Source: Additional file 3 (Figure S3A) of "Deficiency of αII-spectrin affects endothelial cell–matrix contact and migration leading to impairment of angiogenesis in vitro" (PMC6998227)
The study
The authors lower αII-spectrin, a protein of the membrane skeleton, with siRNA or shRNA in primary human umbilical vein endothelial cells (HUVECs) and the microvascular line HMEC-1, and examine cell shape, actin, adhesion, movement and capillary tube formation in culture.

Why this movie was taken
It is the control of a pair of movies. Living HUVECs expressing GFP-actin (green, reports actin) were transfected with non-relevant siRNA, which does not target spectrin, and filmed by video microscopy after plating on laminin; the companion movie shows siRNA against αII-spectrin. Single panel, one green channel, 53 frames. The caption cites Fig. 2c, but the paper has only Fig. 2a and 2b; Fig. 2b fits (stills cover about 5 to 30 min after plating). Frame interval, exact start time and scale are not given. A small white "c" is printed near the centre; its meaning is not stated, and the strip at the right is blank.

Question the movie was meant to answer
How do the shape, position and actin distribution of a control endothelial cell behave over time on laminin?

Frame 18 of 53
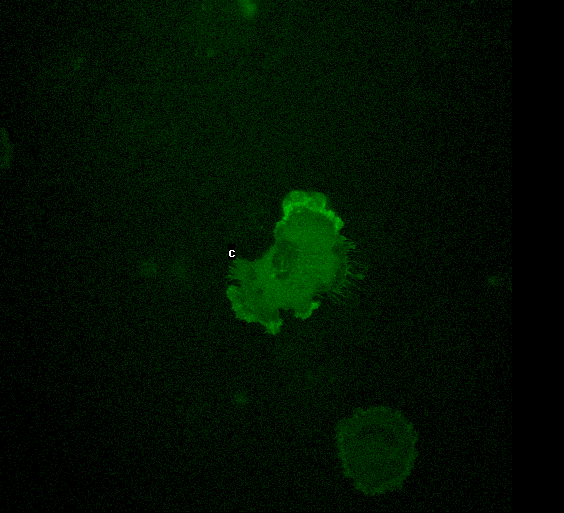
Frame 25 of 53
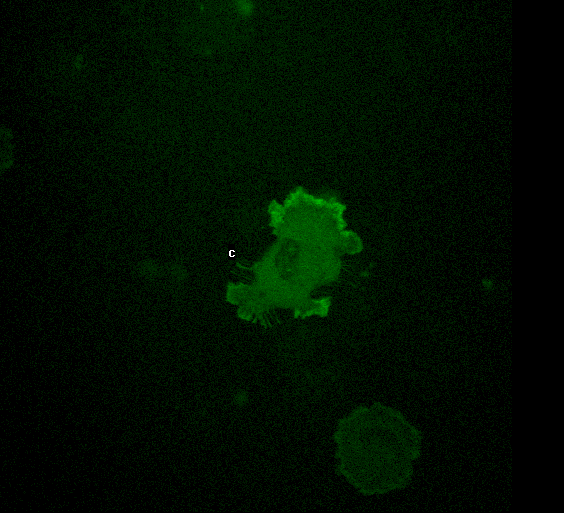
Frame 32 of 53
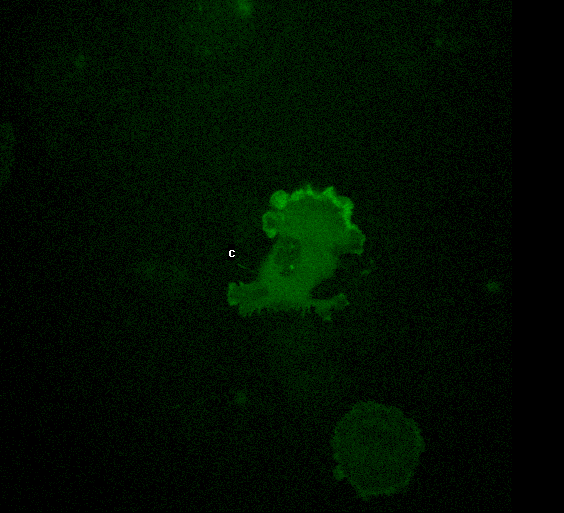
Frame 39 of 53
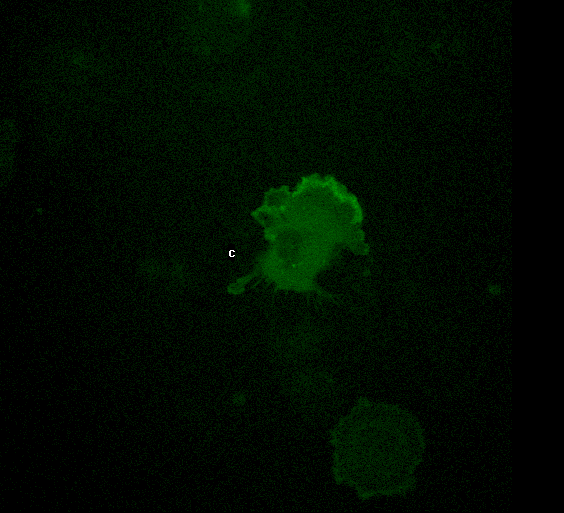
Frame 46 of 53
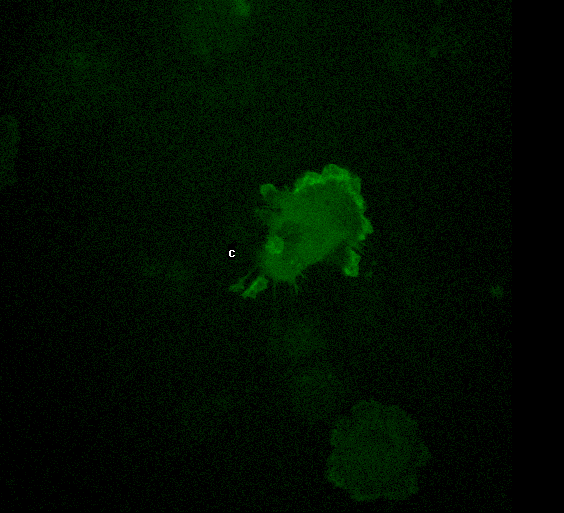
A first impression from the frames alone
Protrusions seem to travel sideways along the front, repeatedly toward the withdrawn flank. Seen: the crest lobe at 17-18 is followed by a corner lobe at 20-21 and a flank lobe at 23-24. The crest sheet at 35-36 is followed by a corner sheet at 41-42 and a flank bulge at 44-45. The crest sheet at 47-48 is followed by a corner lobe at 50-51. Known: lateral protrusion waves occur in other cells. Inference: an actin wave may start at the crest and run preferentially one way, which would explain why the front widens and the cell drifts toward that side. Independent lobes could give the same impression at this sampling.

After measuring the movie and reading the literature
Cell-front bulges show no detectable one-way travel
In the one control blood-vessel cell filmed, the front pushes out separate actin-rich bulges at its top and right corner; edge and actin maps show no one-way wave, although a weak one could have been missed, and one right-flank bulge stayed nearly fixed on the dish while the cell moved past.

Two tests that a wave claim needs cannot be run here: there is only one moving control front, and no Rac or WAVE reporter. The test that can be run, direction in the edge and actin maps, does not support a one-way wave.

The lobes are real. Enlarged frames show sheets at the crest and separate lobes at the corner and flank, and unwrapping the edge gives nine outward bursts near 10° and 40-50° from the crest.

A rightward wave should make movement at one angle predict later movement further right. Over frames 14-52 it did not: 0 of 12 velocity tests favoured either direction (right half, 14-60°: difference 0.010, null sd 0.031). The method detected most injected waves at 1.5-2 standard deviations but few at one, so a weak wave is not excluded. The fastest point stepped right 12 times and left 20; burst pairs ran right 9 times and left 6. My first null was too narrow and suggested a leftward bias; the corrected one removed it.

The GFP-actin map gave one positive in twelve uncorrected tests. Over short distances actin features drift leftward on the left half (p=0.014) and lean rightward on the right half (p=0.08). The second is in the reader's direction, but outward drift on both sides is what an advancing cell passing fixed lobes would give. Weak spreading both ways would look the same.

One right-flank lobe fits that account. It was present with the corner lobe at frames 20-21, and from 24 to 42 its tip moved about 8 pixels while the cell's centre moved about 31; a spot on the dish beside it moved about 4. It is not a rule: of five lobes followed, two were nearly fixed for 18 frames (one of uncertain identity), one for 6, and two moved or grew 16-33 pixels. A lower flank strip near frame 44 began detached from the corner; a pointed bump at 43-46 may be continuous with it. Adhesion as the cause is inference.

The depleted companion barely moves its edge and shows no bias; the earlier movie was viewed by eye only.

The paper reports "highly dynamic actin-rich lamellipodia" and shows four stills of this cell; I found no lateral analysis. The nearest work opened, on Dictyostelium (PMC3305346), already describes protrusions left stationary at the sides of an advancing cell. Nothing is established as new; a possible crest-corner alternation (p=0.088) is untested. The directional wave should be set aside.

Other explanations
1. One-way actin wave from crest to right flank (first reader). For: pairs 16.2/16° to 19.8/39° and 33.9/14° to 39.9/38°; burst pairs 9 right to 6 left; right-half GFP lean p=0.08; the 43-46 bump may continue the corner rim. Against: no velocity bias, moderate injected waves detected; corner-first order as common, delays 3.6, 1.1, 6 frames; the left flank leans the opposite way in GFP. About 0.08.
2. Short-range spread both ways from the crest (V-state-like). For: GFP leans outward on both halves at 4-19°. Against: absent from velocity and beyond 12°; passive drift of dish-fixed lobes predicts the same. About 0.15.
3. Crest-corner alternation. For: r=0.59 at -7 and 0.42 at +6. Against: p=0.088, few cycles, 1 cell. About 0.1, not exclusive.
4. Stage drift, focus, bleaching. Dish spot moved about 4 px in 20 frames; velocity result same at three thresholds. About 0.03 as the cause of the lobes.

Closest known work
Nearest: PMC3305346 (opened), Dictyostelium: protrusions start at the front and move rearward relative to the cell, while side bumps are stationary on the substrate and match surface contact. Same: a flank lobe that drifts in the cell's frame. Differs: fast amoeba, 26 cells, alternating sides, contact measured, wave-like motion at the front.
PMC3914813 (opened): model; reviews lateral waves in spreading cells and bulges travelling in different directions. Same: transient local lamellipodia. Differs: theory, other cells.
PMC4320108 (opened): line kymographs of local lamellipodia in confluent GFP-actin HUVEC. Same cell type and reporter. Differs: monolayer, no lateral order in passages read.
PMC7380942, PMC3086868, PMC6799977: search abstracts only, not opened.
Left as new: nothing established; only an untested crest-corner alternation.

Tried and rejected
First null is symmetric by construction and too narrow; its leftward bias (p<0.02) went away with a random-amplitude null (p 0.14-0.41). Fixed versus moving centre: no bias either way. A check returned nothing and was rerun. Second-cell segmentation failed. My first statement that debris was still within about 2 px came from coarse checks; a check replaced it with a dish spot near the flank. My first statement that lobes in general stay fixed was narrowed after 2 of 5 moved or grew.

